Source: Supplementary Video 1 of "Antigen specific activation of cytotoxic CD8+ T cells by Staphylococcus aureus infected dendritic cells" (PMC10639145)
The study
The authors infect mouse dendritic cells in culture with Staphylococcus aureus carrying a model peptide (NP68), and test how CD8+ T cells whose receptor is specific for that peptide (effector F5 T cells, from transgenic mice) respond to them.

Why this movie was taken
It is time-lapse imaging of cells of the DC2.4 mouse dendritic cell line, cultured with S. aureus expressing GFP and NP68, after F5 T cells were added. Green: GFP bacteria. Blue: T cells (CellTrace Violet). Red: propidium iodide in the medium, which labels dying cells. DC2.4 cells were stained with CellTrace Deep Red; the large yellow cells are presumably these, although the paper does not state the movie's colour for them. One field, each frame a projection of 10-20 slices. A white arrowhead in the first frame is not explained. Frame interval and total duration are not given. Scale bar 30 µm.

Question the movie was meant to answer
How do the T cells and the bacteria-exposed dendritic cells behave in the same culture, and does the state of the dendritic cells change over time?

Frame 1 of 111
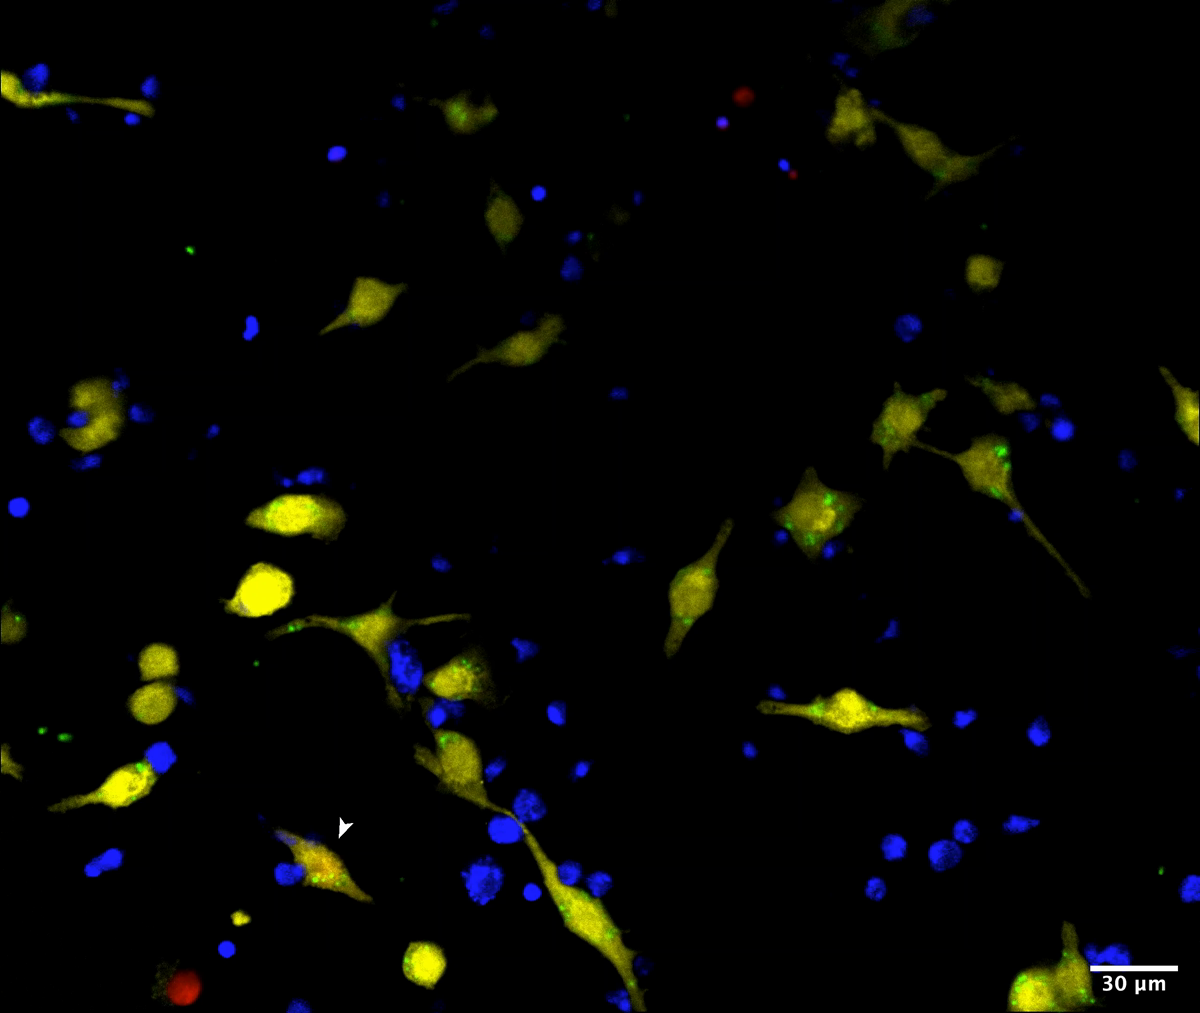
Dendritic cells that have taken up Staphylococcus aureus are sharing a culture with CD8+ T cells able to recognise a peptide those bacteria carry. Dendritic cells normally engulf bacteria, degrade them in phagosomes and can cross-present fragments on MHC class I. If NP68 reaches the surface this way, F5 receptors should bind it, and effector T cells can then stop, form a synapse and kill with perforin and granzymes. Propidium iodide reports the end point, because it reaches nucleic acids only once the plasma membrane fails.

At this moment most dendritic cells are intact: many are spread, with long processes, and exclude the dye, while a few are rounded. Many hold GFP puncta, probably bacteria in phagosomes, though a projection cannot prove each one is inside; few bacteria lie free. T cells are already abundant, some scattered and others against dendritic cell bodies or processes, but one frame cannot separate stable synapses from passing touches. Only a few bodies are strongly propidium-positive. The arrowed dendritic cell carries bacteria, touches T cells and has a faint, warmer-toned signal over its body, possibly early dye entry. Because S. aureus toxins can also kill host cells, later death will not by itself prove T-cell killing.

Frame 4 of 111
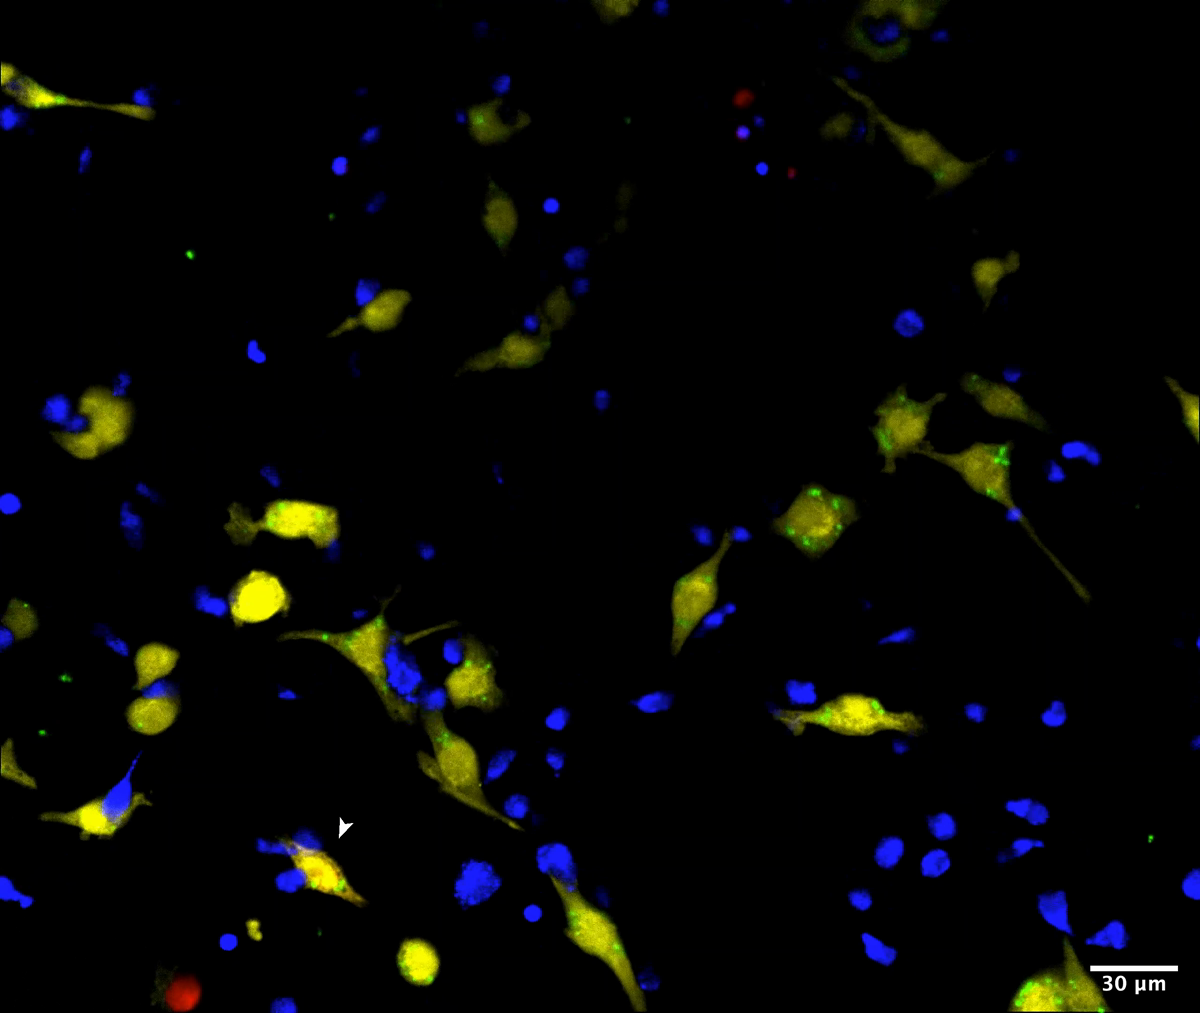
F5 T cells are now searching the culture, and some have stopped on dendritic cells. Many of the scattered T cells change position and outline from frame to frame, as expected of crawling cells, whereas others keep their contacts. One T cell stays against the flank of the arrowed dendritic cell throughout while more gather at its upper end, and a clump remains on the branched dendritic cell. On the bright dendritic cell at the left, a rounded T cell elongates over the body and trails a thin tail, probably a uropod, with its front on the target. Such arrest could reflect receptor recognition of NP68, though adhesion alone could also hold a T cell.

No dendritic cell becomes strongly propidium-positive. The arrowed cell keeps its warm tone without a clear rise, so contact has not yet led to evident membrane failure. Other dendritic cells still extend and retract processes, so their cytoskeleton remains active.

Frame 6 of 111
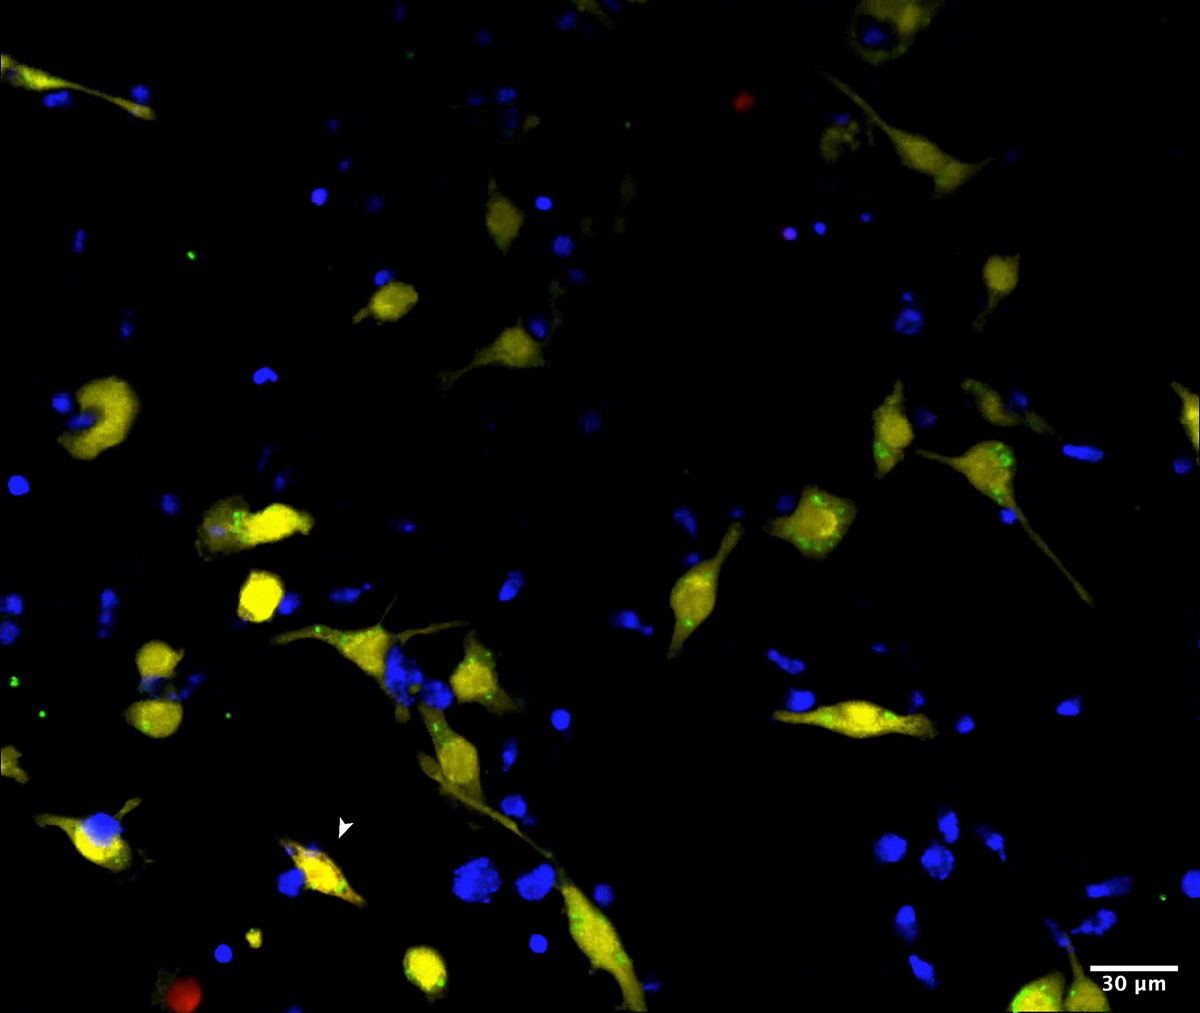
F5 T cells are sorting into those that hold a dendritic cell and those that only pass by. On the bright dendritic cell at the far left, the T cell with the trailing tail draws it in over two frames and rounds up on the body. A T cell that stops crawling loses its polarity this way, and in other systems this accompanies synapse formation after receptor engagement; here neither receptor signalling nor granule release is visible. Its target stays propidium-negative.

On the arrowed dendritic cell, most T-cell signal at the upper end disperses while the T cell on the flank stays, so the earlier gathering was largely transient. Its warm tone persists without a clear rise. The clump on the branched cell also holds.

Dendritic cells remain active: one spreads a broad, thin lamella with GFP bacteria near its base, and another extends a process to its neighbour, probably by actin-driven protrusion.

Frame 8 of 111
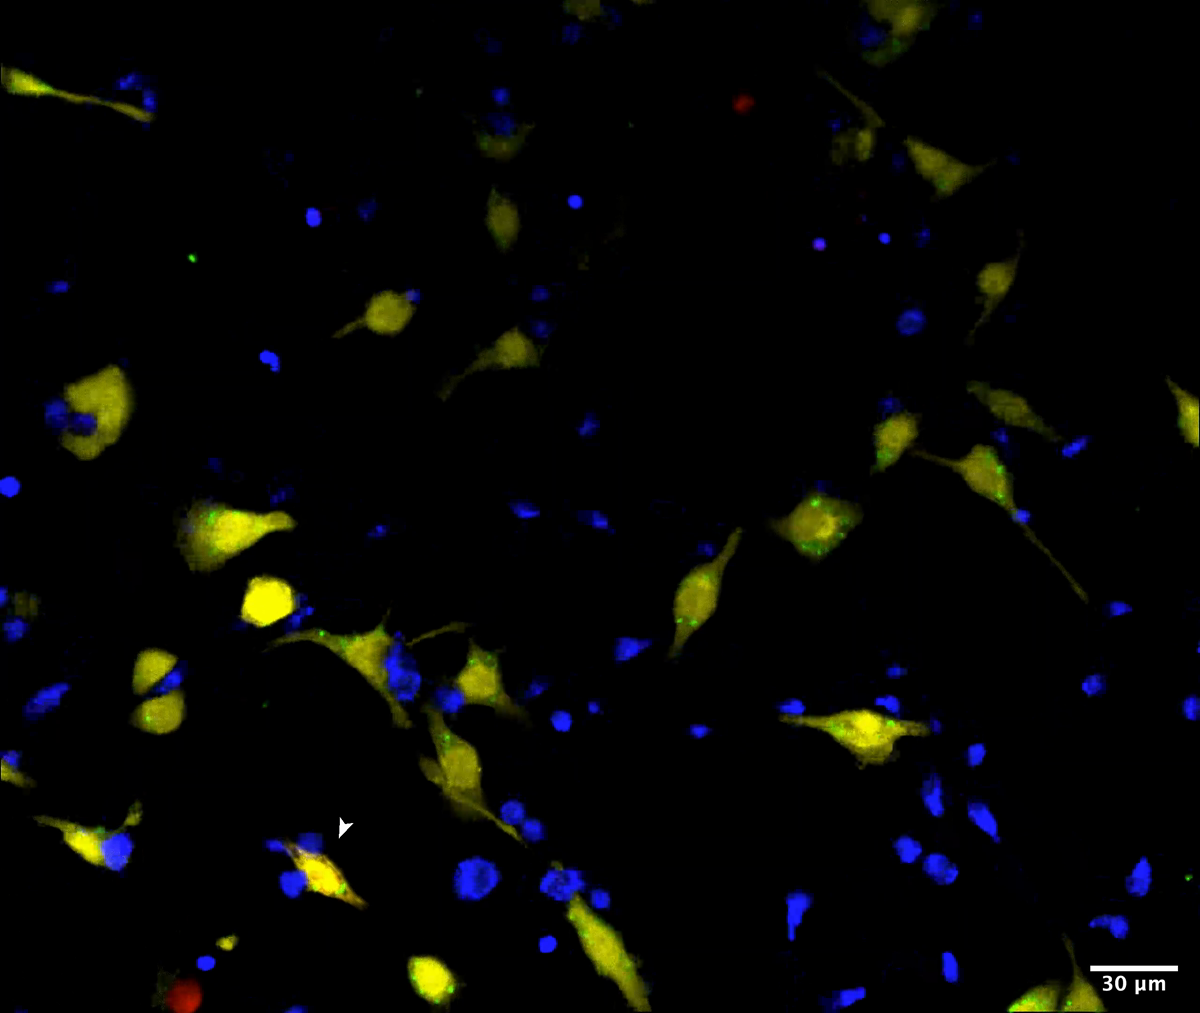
The dendritic cells are still remodelling while T cells hold on to them, so contact has not yet disabled their cytoskeleton. The long, bacteria-laden cell in the right half of the field pushes a ruffled lamella from its belly, small in the first step and broader in the second, while T cells sit along its opposite edge. The dendritic cell that had spread a thin lamella now moves its body into it, becoming a wedge with a narrow rear. This looks like migration, probably actin protrusion in front and myosin contraction behind.

T-cell contacts differ in stability. The T cell that had rounded up at the far left slides across its target to the base of a process, so my reading of full arrest was too strong. T cells gather again at the arrowed cell's upper end while its flank partner stays, suggesting repeated visits around one durable contact. Its warm tone does not clearly rise, and no dendritic cell newly takes up propidium iodide.

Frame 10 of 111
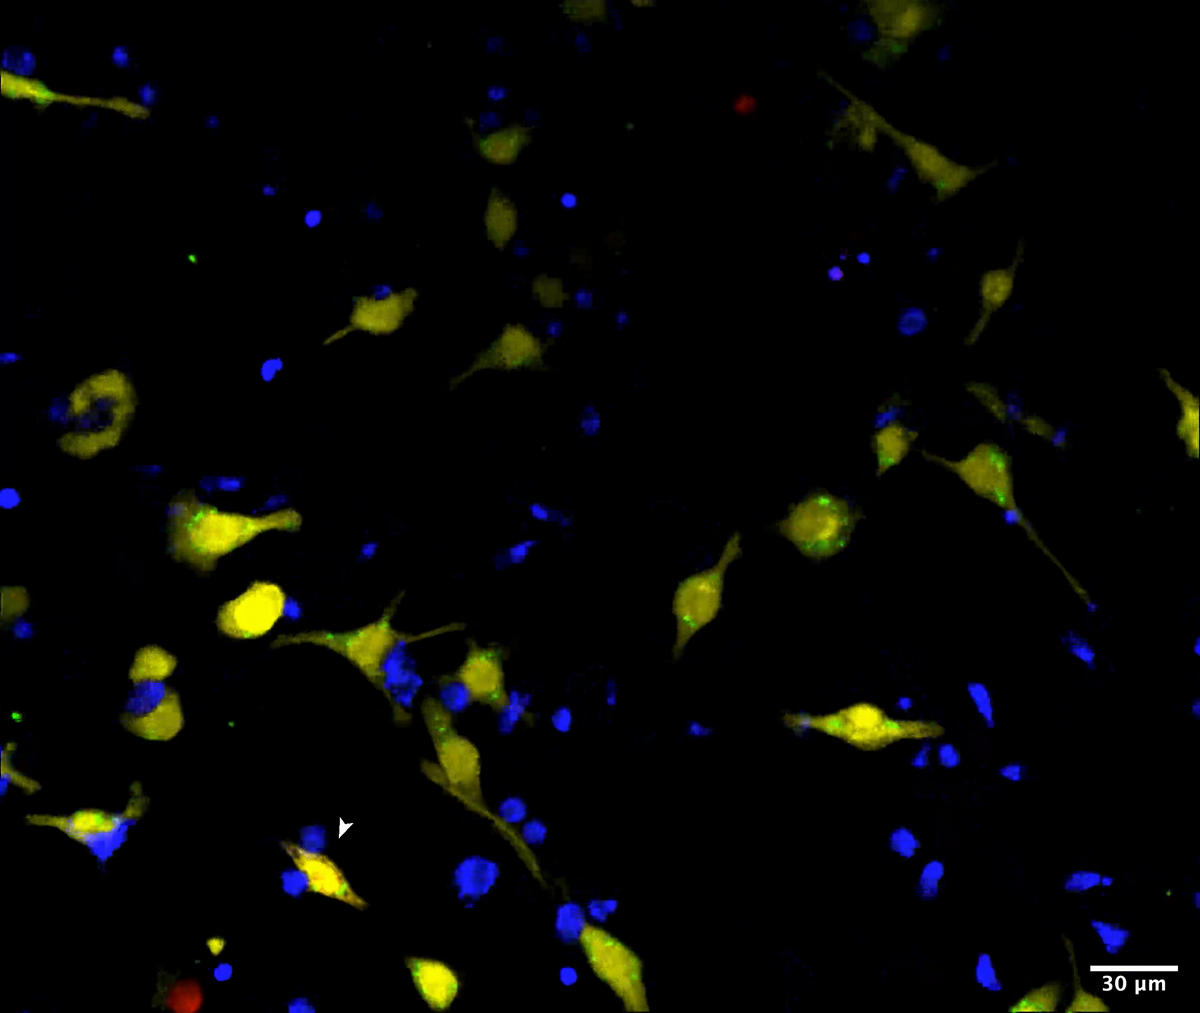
The dendritic cells are still reshaping around T cells without losing membrane integrity. The long, bacteria-laden cell withdraws its belly ruffle in two steps and becomes a spindle as one end process lengthens, so that lamella was a brief actin protrusion. Most T cells along its opposite edge move off, leaving T-cell signal over the other process; those contacts were mostly short. Below the branched cell, another dendritic cell extends a long process past two T cells.

Elsewhere contacts tighten. The kidney-shaped dendritic cell curls into a crescent around T-cell signal, perhaps because the T cell indents it, though the projection cannot tell indentation from overlap. At the far left, the sliding T cell now flattens along its target, which would widen their interface but does not prove a synapse.

A bacteria-bearing dendritic cell draws in its corners and rounds up. This could be early injury or reversible motility; it stays propidium-negative. The arrowed cell keeps its flank partner and one rounded T cell above, with no clear rise in its warm tone.

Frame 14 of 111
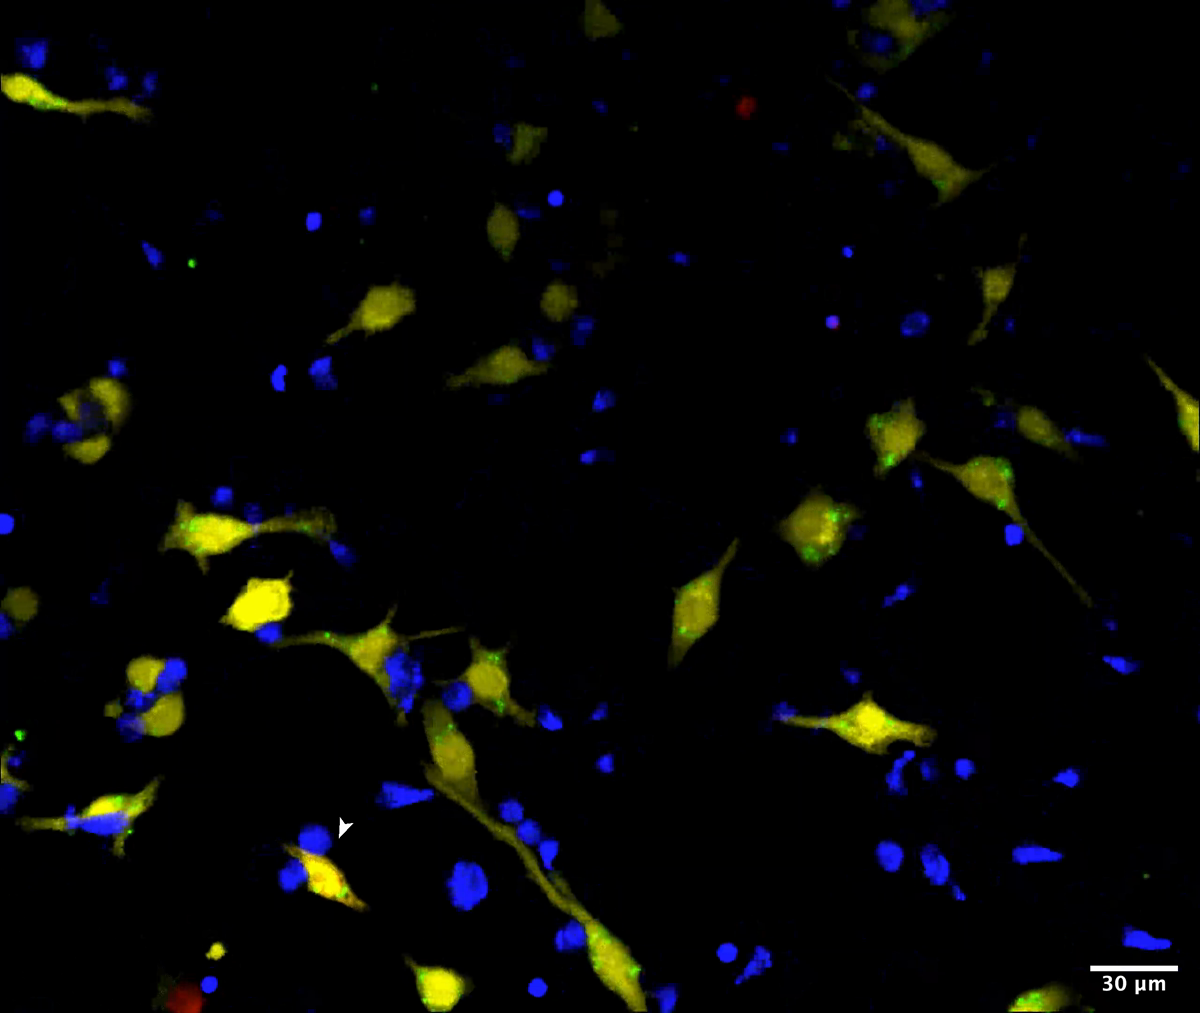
The dendritic cells keep their motile machinery and membrane integrity even as T cells settle on several of them. The bacteria-bearing cell that had rounded up puts out corners again, so that rounding was reversible motility rather than early death. The cell below the branched one extends its process until it meets, or at least overlaps, the dendritic cell beneath, with T cells lining the bridge. The wedge-shaped cell also lengthens its leading process.

T cells build up at the pair of rounded dendritic bodies on the left: one stretches through the gap between them, then several occupy it. The crescent-shaped dendritic cell breaks into lobes around its T-cell signal. T cells might be squeezing it, but overlap could look similar, and fragmentation is not established.

The arrowed cell now keeps both its flank and upper T cells throughout, so the upper contact has become more durable. Its warm tone does not clearly rise, and no dendritic cell becomes newly propidium-positive; sustained contact alone has not yet brought visible lysis.

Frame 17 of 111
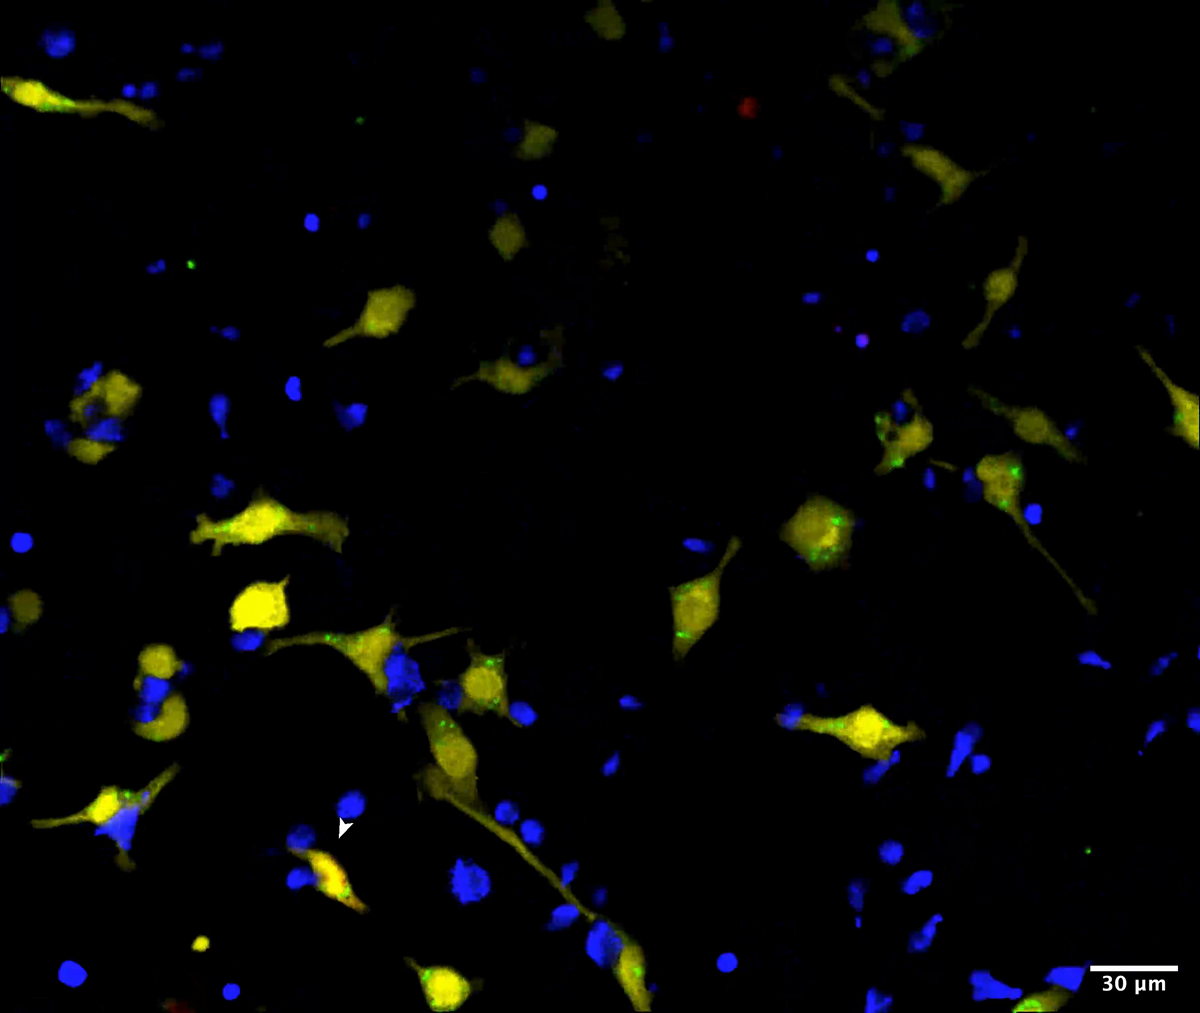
T cells now press into or lie across more dendritic cells, and some processes break up beside them. The bacteria-bearing cell next to the long-tailed one hollows over the last two frames, with T-cell signal in the notch, probably from indentation. The tail-bearing neighbour draws back, stranding a piece of process near T cells, and the upper spindle cell's long process also separates from its body. T-cell traction or local injury could cause this, but so could normal retraction or a process leaving the imaged depth.

The paired bodies stay cupped around their T cells, while the far-left T cell bulges away from its target without letting go. Another dendritic cell shifts its body into its process, so motility continues.

The arrowed cell keeps both T cells as a third crawls nearby, but it begins to narrow: its projected area falls by about a tenth from frame 14 to 17. Its warm tone does not clearly rise, so if this is early injury its membrane has not yet visibly worsened; contraction would look the same. No dendritic cell becomes newly propidium-positive. One faint round dendritic cell vanishes without dye uptake, so movement out of depth is as plausible as death.

